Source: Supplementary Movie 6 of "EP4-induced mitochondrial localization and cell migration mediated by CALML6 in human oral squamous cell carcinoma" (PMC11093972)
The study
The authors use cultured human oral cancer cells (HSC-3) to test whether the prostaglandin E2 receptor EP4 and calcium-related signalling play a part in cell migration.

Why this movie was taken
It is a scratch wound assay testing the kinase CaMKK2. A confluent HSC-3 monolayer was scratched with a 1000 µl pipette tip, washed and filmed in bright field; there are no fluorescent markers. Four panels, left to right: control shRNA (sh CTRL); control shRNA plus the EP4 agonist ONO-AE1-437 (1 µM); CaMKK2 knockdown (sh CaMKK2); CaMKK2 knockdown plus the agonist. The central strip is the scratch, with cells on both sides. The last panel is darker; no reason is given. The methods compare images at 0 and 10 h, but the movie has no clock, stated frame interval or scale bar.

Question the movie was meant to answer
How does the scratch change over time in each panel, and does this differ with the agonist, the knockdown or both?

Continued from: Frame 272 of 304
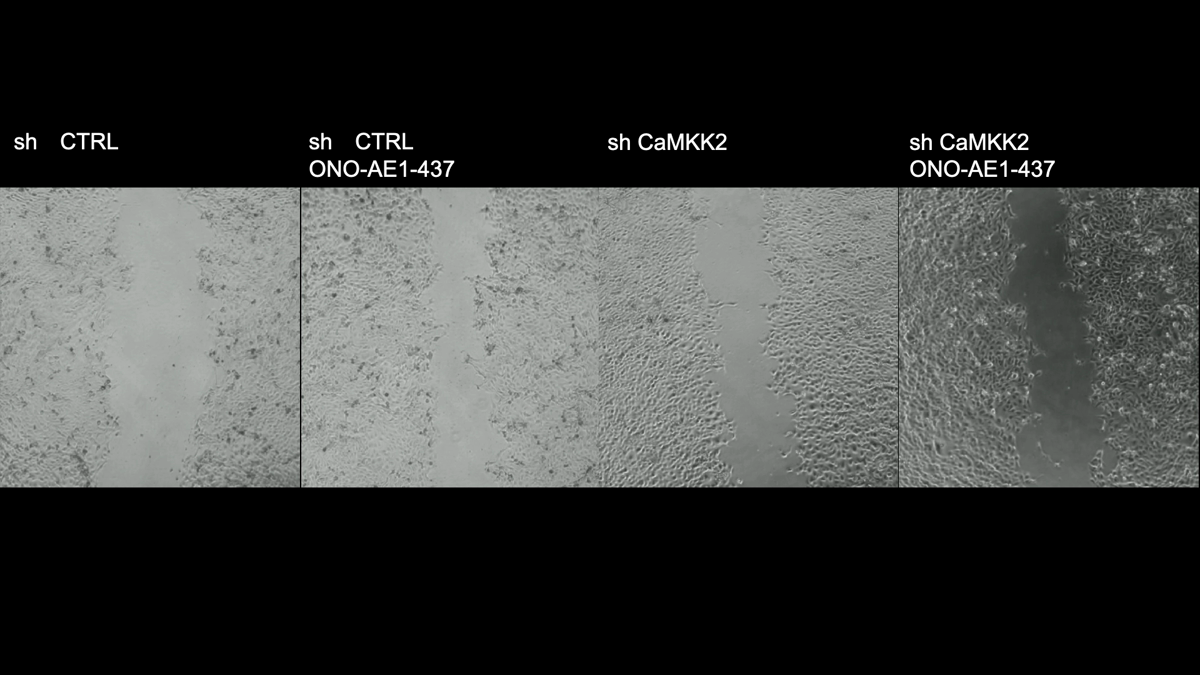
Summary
Scratching gave these HSC-3 sheets free edges. In epithelia generally, border cells respond by polarising, gripping the substrate and pulling on junction-linked followers. EP4 signalling, perhaps through calcium and CaMKK2, could tune this, but bright field shows only the resulting movement. The movie has no clock, so timing is by frame number. One opening image is held through frame 54. From frame 55 to frame 252 all four sheets advance from both margins in abrupt steps between held images; nothing moves after that, and all wounds remain open. Followers stayed packed, so migration was mainly collective, though spreading and division may have contributed. Early advance was similar in all cultures; from about frame 101 the two control sheets slowed more than the two knockdown sheets. Fronts began fairly continuous, then grew uneven, with pointed processes clear by frame 212 in the knockdown-plus-agonist culture and later in others. There, an island of motile cells joined the front by frame 252, while a few isolated cells never did.

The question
Partly answered. From first to last image the untreated control loses about half its gap and the other three roughly 65–70%. Much of the agonist-treated control's narrower final gap reflects a narrower start: from frame 101 on, it closes only about 1.1–1.2 times as much distance as the untreated control. Over the same frames both knockdown wounds close about 1.7–2 times as much as untreated control, with no visible gain from agonist. The missing agonist response could fit an EP4 effect needing CaMKK2, but the faster closure of knockdown alone argues against CaMKK2 being required for migration itself, and a sheet already moving fast may leave little room for a gain. In the study's sister movies agonist-treated control wounds nearly close while untreated ones stay wide, and the CaMKK2 inhibitor STO-609 plus agonist leaves the wound wide open; EP4 agonist also speeds HSC-3 migration in later work (PMC12859506). The agonist effect here is therefore unusually small. One wound per condition and unverified knockdown prevent a firm conclusion.

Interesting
1. The island in the knockdown-plus-agonist wound stretches, shortens and joins the front while nearby specks stay fixed. Isolated cells lower in that strip also move, stretch into spindles, meet and part, yet remain separate at the end. Motile stragglers may help bridge a wound when they meet the sheet. I am confident of movement, moderately of joining; labelled E-cadherin and single-cell tracking would test whether junctions re-form.

2. Rounded or compact bodies accumulate over both control sheets, roughly doubling in density between the opening image and about frame 95, then staying near that level; bright ones rise and then decline in one knockdown-plus-agonist sheet. They could be dividing, dying or loosely attached cells. The accumulation in controls is fairly clear; whether knockdown alone has fewer cannot be judged because its optics differ. Phospho-histone H3 and cleaved caspase-3 staining, with matched imaging, would distinguish these.

3. Late fronts are ragged, and cells enclose a bare pocket in the knockdown-plus-agonist wound that shrinks but is not fully covered (frames 237–272). Uneven traction or poor local adhesion might explain this. Raggedness is clear, the pocket moderately so, the cause a guess. Traction-force imaging, with actin and focal adhesions labelled in replicate wounds, could test it.

